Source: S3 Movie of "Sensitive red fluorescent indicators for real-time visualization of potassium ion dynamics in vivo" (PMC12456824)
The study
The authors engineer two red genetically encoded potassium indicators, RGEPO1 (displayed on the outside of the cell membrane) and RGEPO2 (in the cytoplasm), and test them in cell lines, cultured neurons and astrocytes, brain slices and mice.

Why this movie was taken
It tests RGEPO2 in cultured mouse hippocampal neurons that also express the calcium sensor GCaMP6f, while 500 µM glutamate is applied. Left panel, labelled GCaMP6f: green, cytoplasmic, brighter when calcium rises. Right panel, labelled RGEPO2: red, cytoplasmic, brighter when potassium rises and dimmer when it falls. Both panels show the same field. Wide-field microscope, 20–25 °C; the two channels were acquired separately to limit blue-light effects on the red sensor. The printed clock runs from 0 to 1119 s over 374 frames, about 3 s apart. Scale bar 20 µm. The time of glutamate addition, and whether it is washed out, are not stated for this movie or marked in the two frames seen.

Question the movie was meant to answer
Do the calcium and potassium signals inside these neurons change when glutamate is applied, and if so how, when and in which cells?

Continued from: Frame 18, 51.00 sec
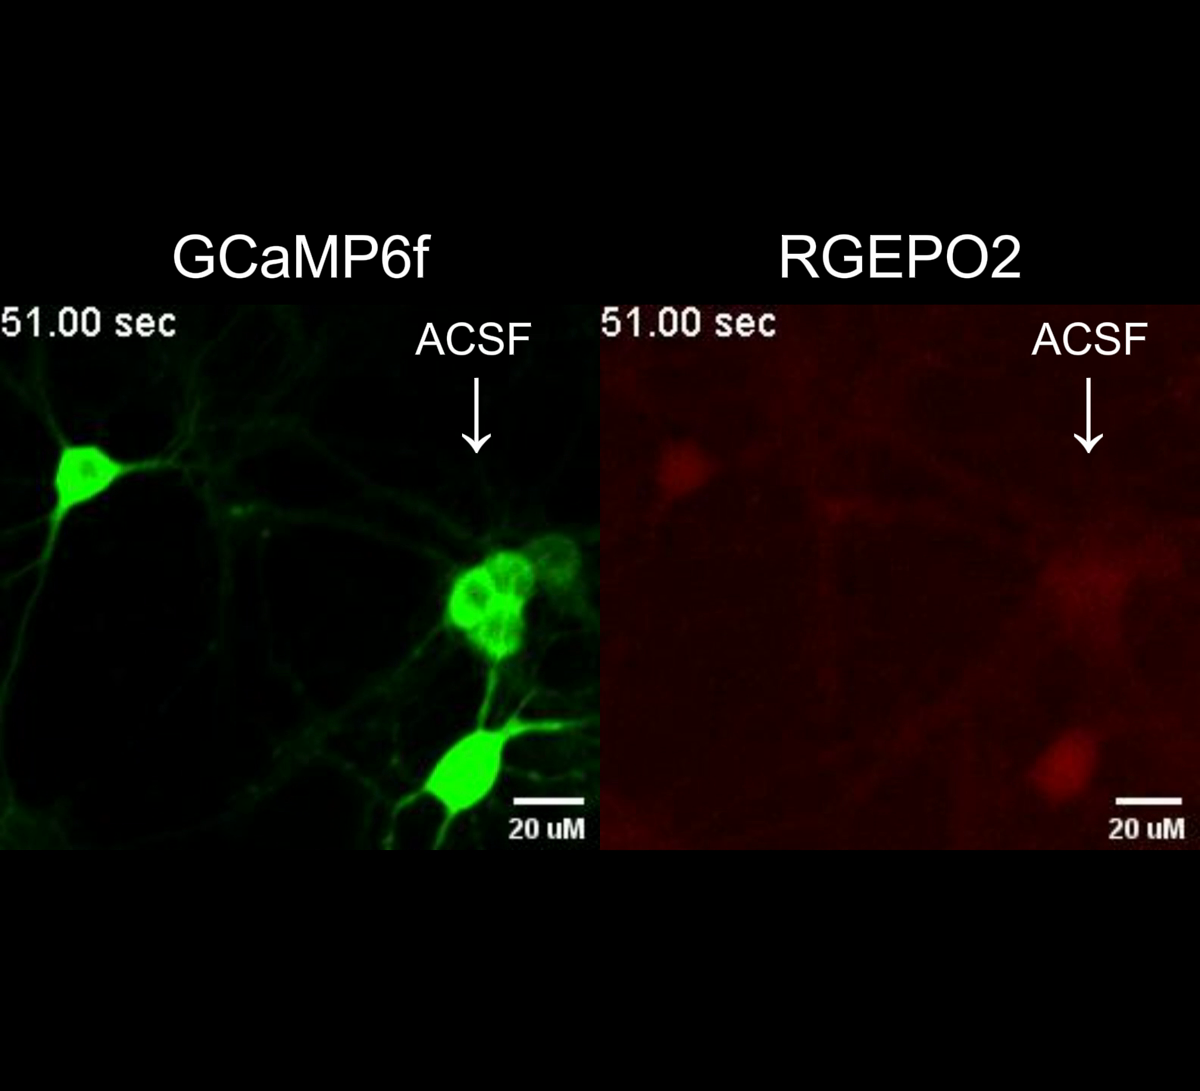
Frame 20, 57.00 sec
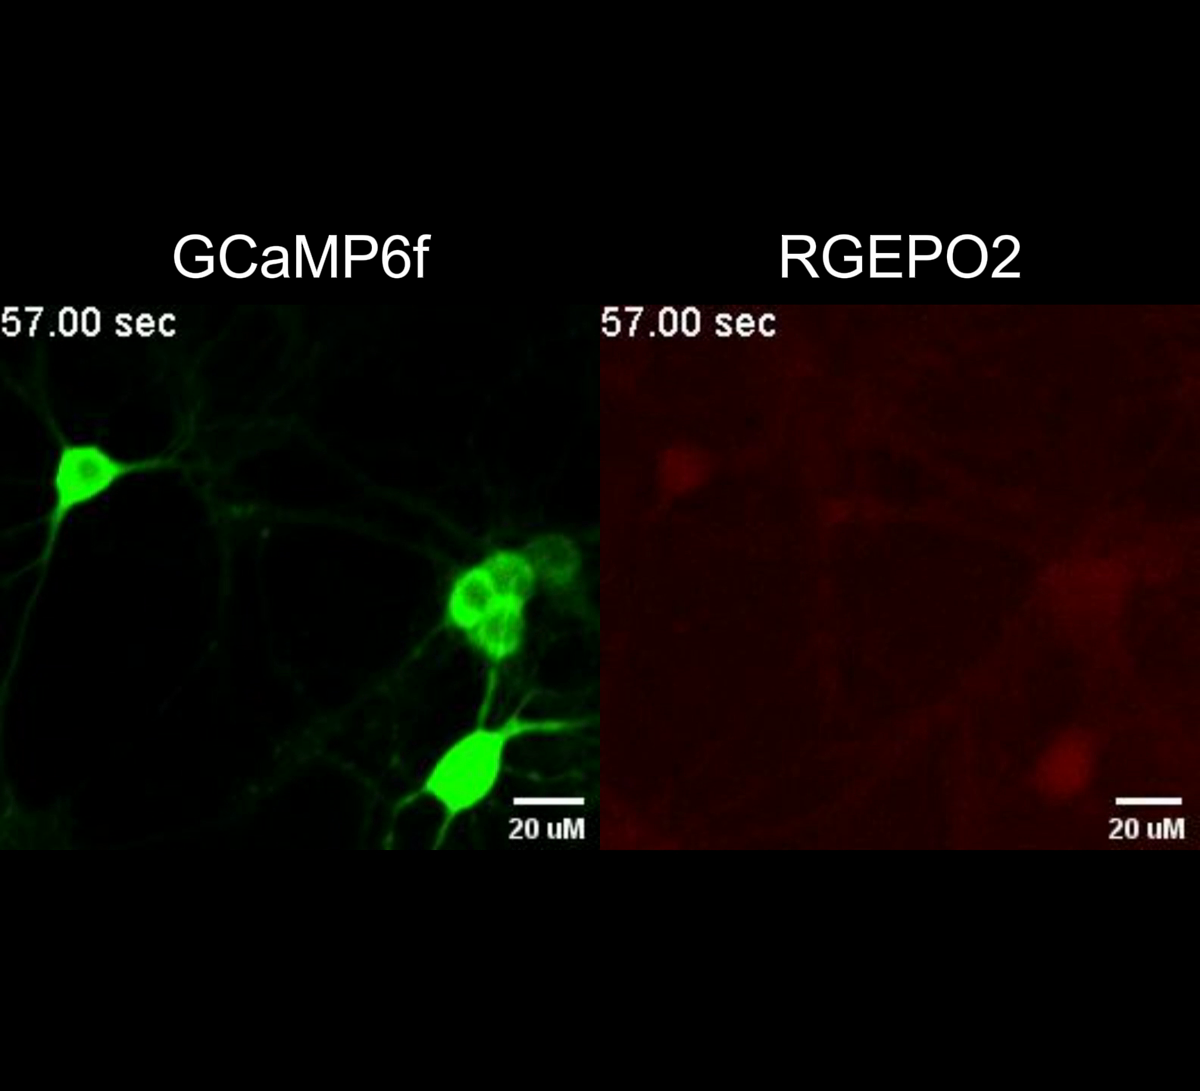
The neurons have not begun to recover in the first 6 s after the ACSF mark. Calcium keeps easing at about its earlier pace: GCaMP6f slips further in the clustered somata and their paler neighbour, and the isolated neuron's dim, probably nuclear, centre is slightly clearer, while the neuron below remains saturated. RGEPO2 does not rebound in any soma. The neuron below goes on losing it about as fast as before the mark, to about 36% of its start, while the isolated neuron and the already faint cluster lose less per frame than they did, so their efflux may be slowing or the sensor may be near its floor.

ACSF may still be replacing the bath. NMDA receptors are also half-activated by only a few micromolar glutamate in other preparations, so 500 µM must fall more than a hundredfold before they close, whereas lower-affinity AMPA receptors should shut off sooner. Residual depolarization could therefore still offset the Na⁺/K⁺-ATPase, which also works more slowly at room temperature.

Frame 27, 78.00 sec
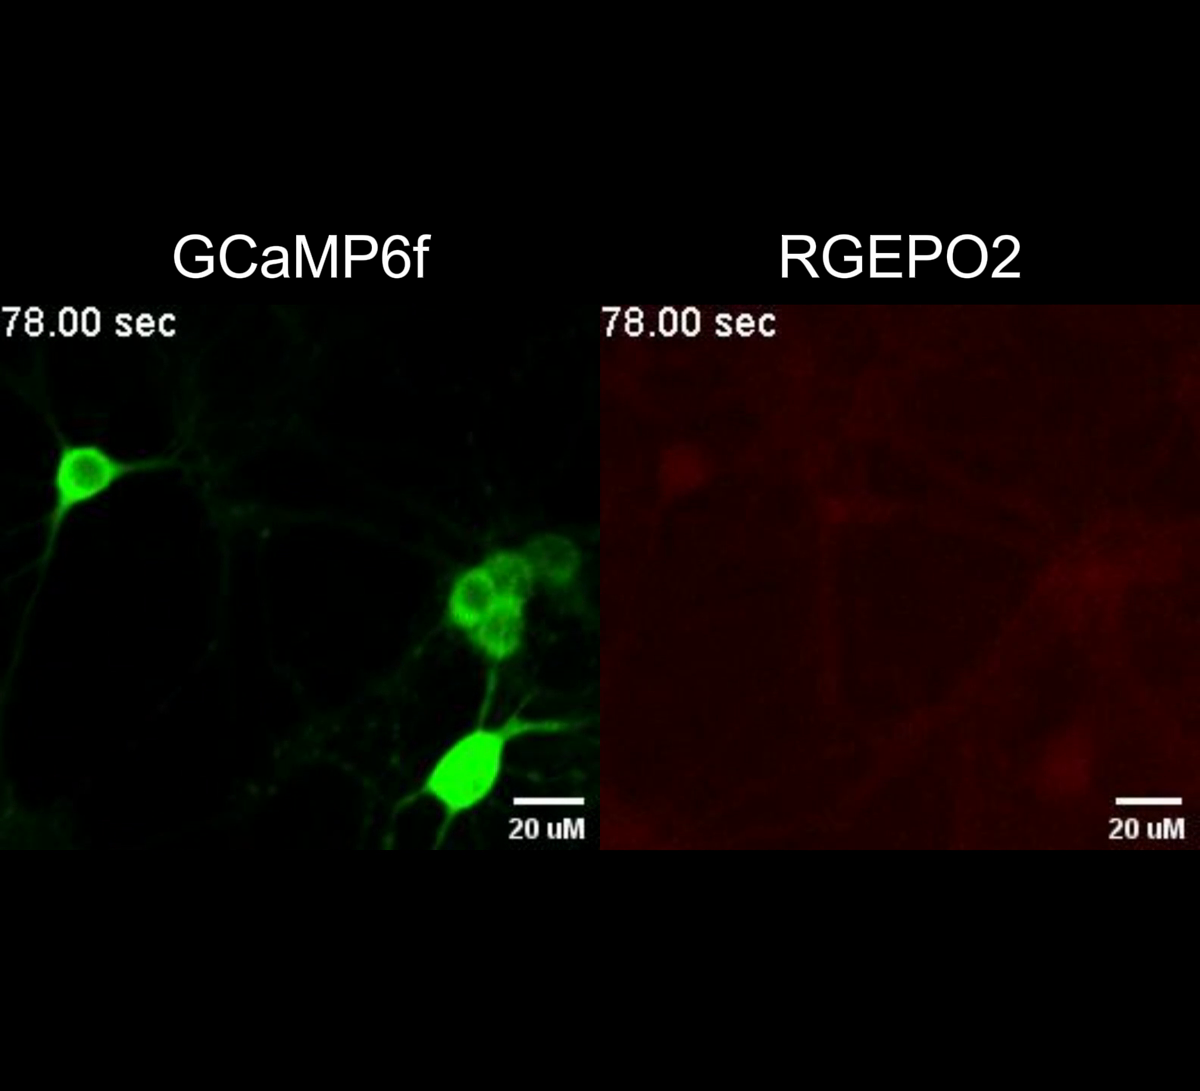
The neurons still show no potassium recovery 27 s after the ACSF mark, and the neuron below the cluster, the last to lose potassium, has caught up with the others. All the main somata now keep only about 15-25% of their starting RGEPO2 signal, and that neuron barely stands out from the mesh while its GCaMP6f stays saturated. The isolated neuron and cluster dim only slightly further, so net loss is probably slowing in those cells unless the sensor is near its floor.

Calcium is clearing readily elsewhere: GCaMP6f drops by about a quarter in the isolated neuron and a third in the cluster within 21 s, and their nuclear regions stand out more. Continued potassium loss alongside clearing calcium suggests that the membrane has not fully repolarized. Residual glutamate on NMDA receptors, calcium-activated potassium channels, or a sodium-loaded cell whose Na⁺/K⁺-ATPase is short of ATP could each explain this. Lasting acidification could also hold RGEPO2 down.

The somata and proximal dendrites stay smooth, but fine neurites near the neuron below fade between dots that keep their calcium. These may be local swellings, as in mild excitotoxic beading, or boutons that clear slowly.

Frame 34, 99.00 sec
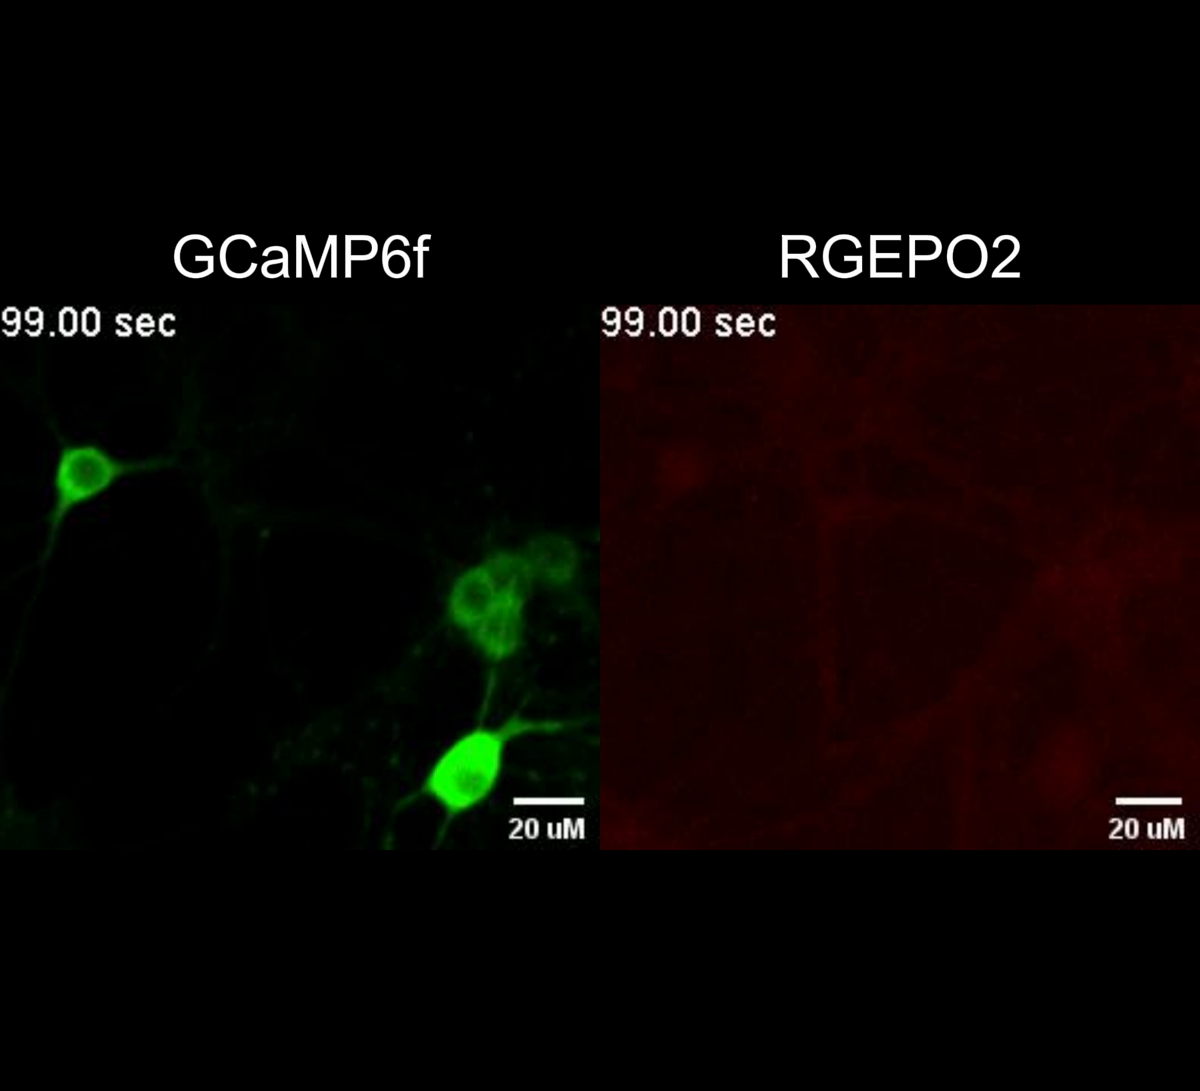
The neuron below the cluster finally shows calcium easing, the last of the main somata to do so. A dim, probably nuclear, region emerges in its GCaMP6f signal from about 84-90 s and is clear by 99 s, while the surrounding cytoplasm is still near saturation. It was also the slowest to lose potassium, so it may carry a larger calcium load or clear it more slowly, though higher sensor expression would delay the visible decline too. The isolated neuron and the main cluster somata meanwhile clear fast, each losing about a third of their remaining GCaMP6f signal in 21 s, and the fine neurites fade further between their persistent dots. Extrusion and mitochondrial uptake are thus well ahead of entry in these cells.

Potassium has not begun to return 48 s after the ACSF mark. RGEPO2 slips a little lower in every soma, to about 13-22% of its start in the main ones. Efflux therefore still slightly exceeds what the Na⁺/K⁺-ATPase returns, though a sensor near its floor, persistent acidification or slow bleaching could look similar.

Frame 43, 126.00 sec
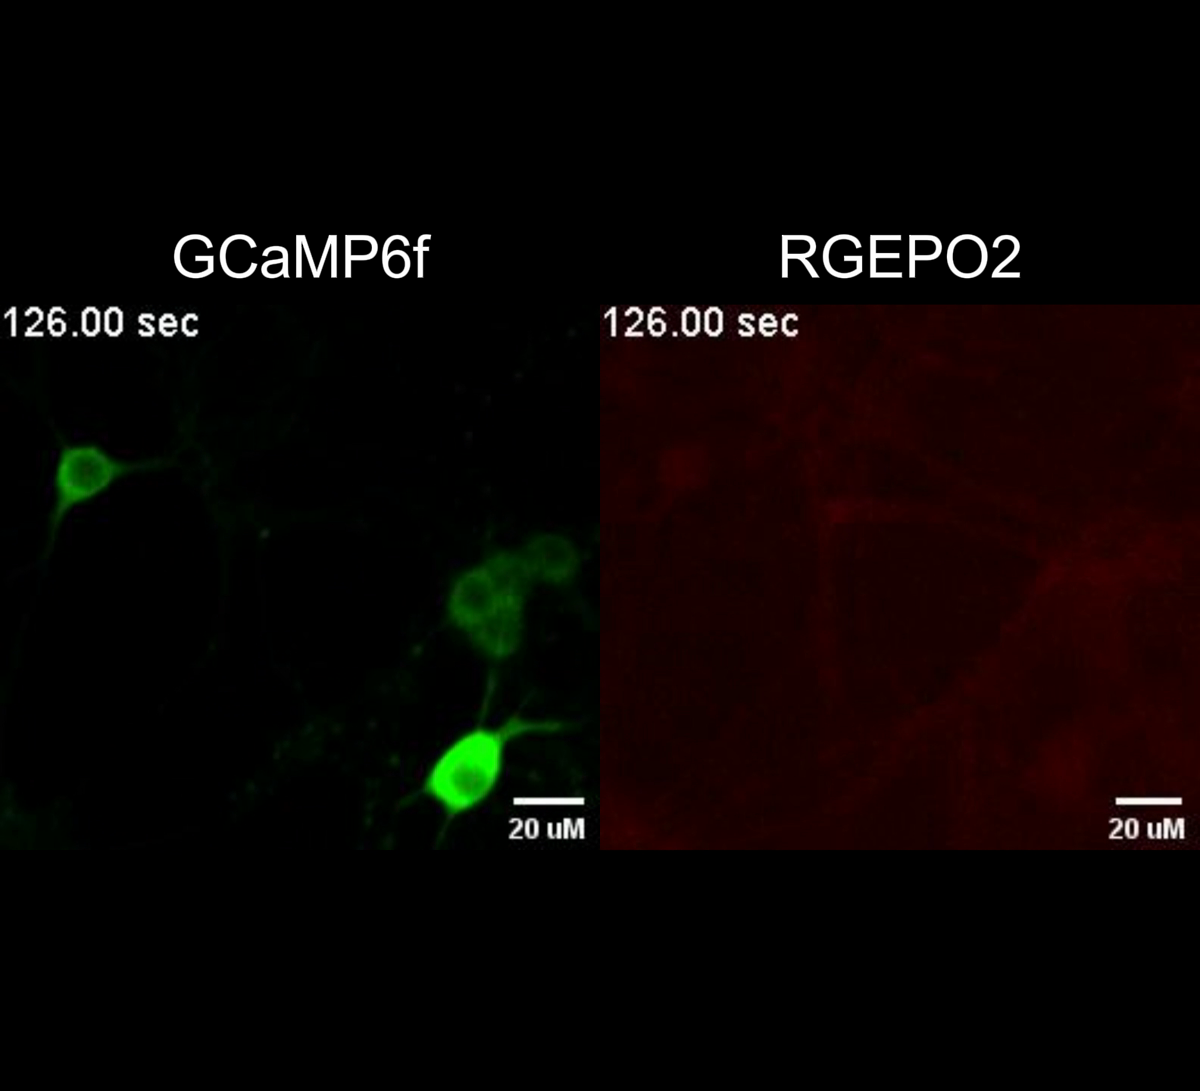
The neurons keep clearing calcium while potassium reaches its low point and levels off there. GCaMP6f falls by about a third in the isolated neuron and by a third to nearly a half in the clustered somata, then flattens toward 126 s. It also fades along the isolated neuron's descending dendrite and the far end of the lower neuron's dendrite, as expected where high membrane area per volume speeds extrusion. The lower neuron dims only slightly and stops dimming from about 110 s; its cytoplasm remains by far the brightest, so entry or mitochondrial release probably balances clearance there.

RGEPO2 bottoms out near 115-120 s, at about 12-20% of its start in the main somata and 30% in the paler one. Net potassium loss has probably stopped about 95 s after the glutamate mark, with the Na⁺/K⁺-ATPase balancing efflux but not yet refilling the cells. In cortical neurons given the same 30 s, 500 µM glutamate pulse, a different potassium sensor also fell for about 120 s before recovering [PMC6331434]. A sensor near its floor could hide further loss, and persistent acidification could mask early recovery.

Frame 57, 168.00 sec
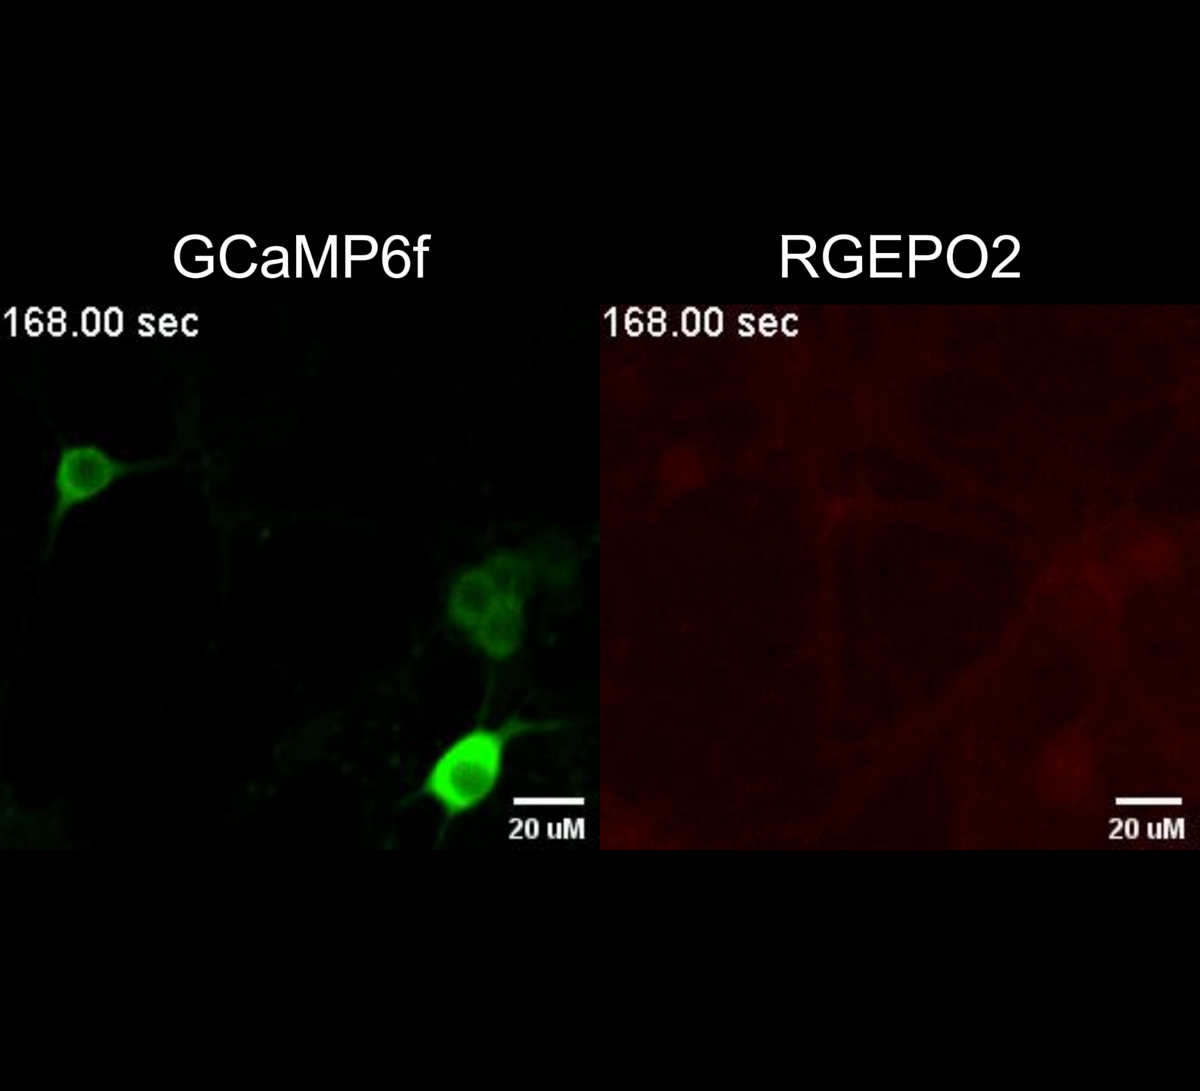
Calcium clearance stalls in most of the neurons, and potassium begins a slight return in some of them about two minutes after the ACSF mark. GCaMP6f in the isolated neuron stays at about five times its resting brightness and the clustered somata hold near three to four times. The paler soma beside the cluster halves by about 138 s and then holds level too. Lingering entry, slow release from mitochondria, or sodium overload weakening Na⁺/Ca²⁺ exchange could all keep calcium up. The lower neuron dims around its nuclear region from about 144 to 165 s, then turns upward again by 168 s together with one clustered soma, so fresh calcium entry may be starting.

RGEPO2 rises a little from its low point in the paler soma (from about 30% to 45% of its start), the lower neuron and one clustered soma, while the isolated neuron and the rest of the cluster hardly change. This is small but lasts over tens of seconds, so the Na⁺/K⁺-ATPase may be starting to outpace efflux there; easing acidification could contribute.

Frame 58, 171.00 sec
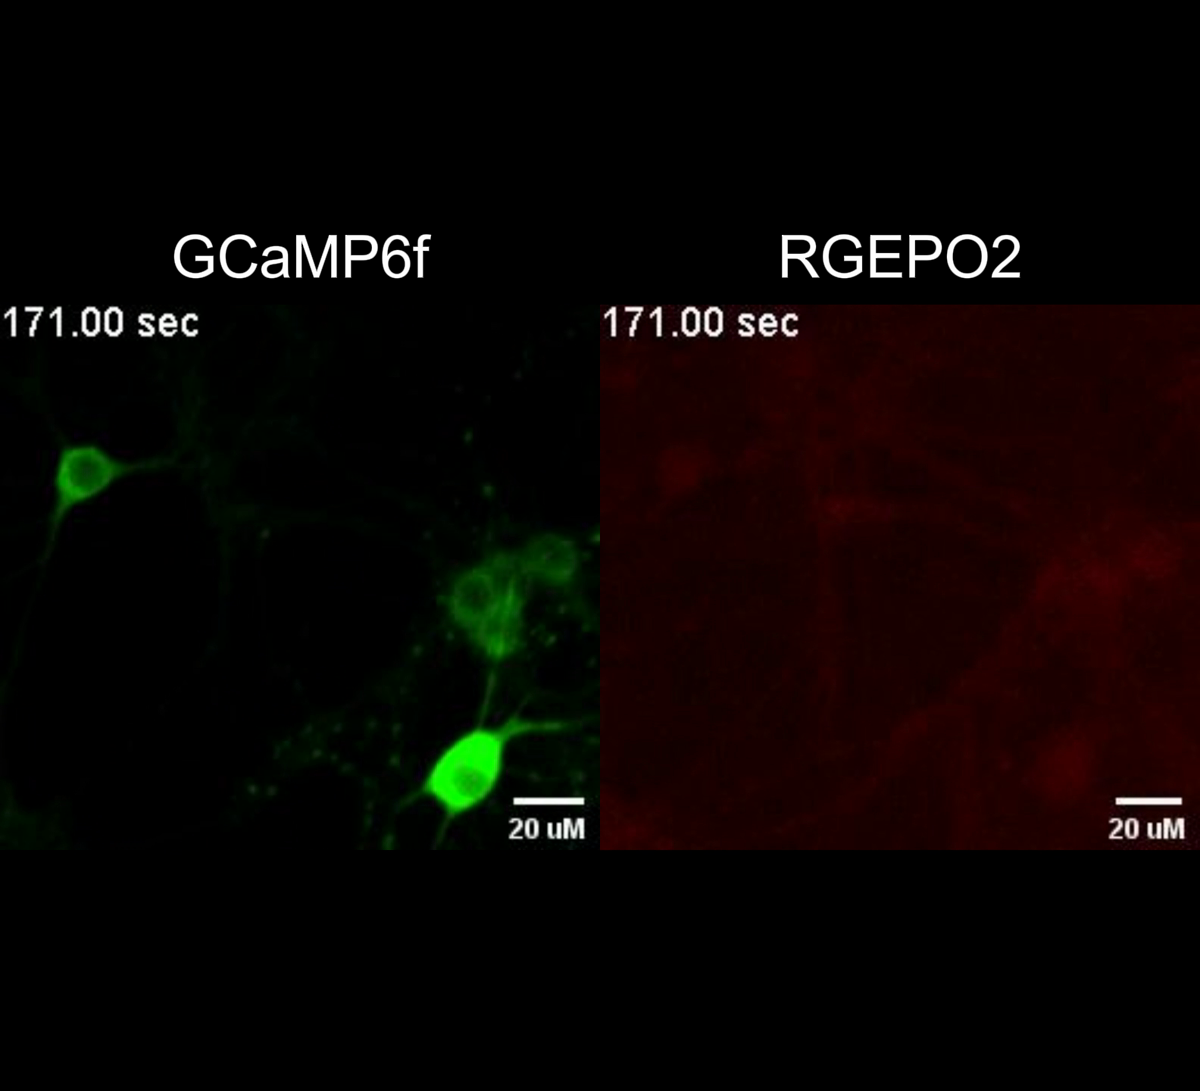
A second wave of calcium probably enters the neurons around the cluster, two minutes after the ACSF mark. GCaMP6f, already turning up at 168 s, more than doubles in the paler soma, rises by half in the lowest clustered soma, which shows a bright streak, and climbs again in the neuron below and its dendrites. The dots along the fine neurites light up in the same places where calcium lingered earlier, while the isolated neuron gains only about 5%. Cells and processes keep their outlines and the RGEPO2 mesh does not sharpen, so a focus shift is less likely, although it cannot be fully excluded.

An abrupt rise shared by neighbouring somata and thin neurites fits a synchronous depolarization: a burst of firing, glutamate released by the neurons themselves, or residual bath glutamate acting as receptors recover. The weak response of the isolated neuron suggests that the drive is local rather than a new bath change.

RGEPO2 shows no matching change in these 3 s, as expected if potassium loss lags calcium entry.

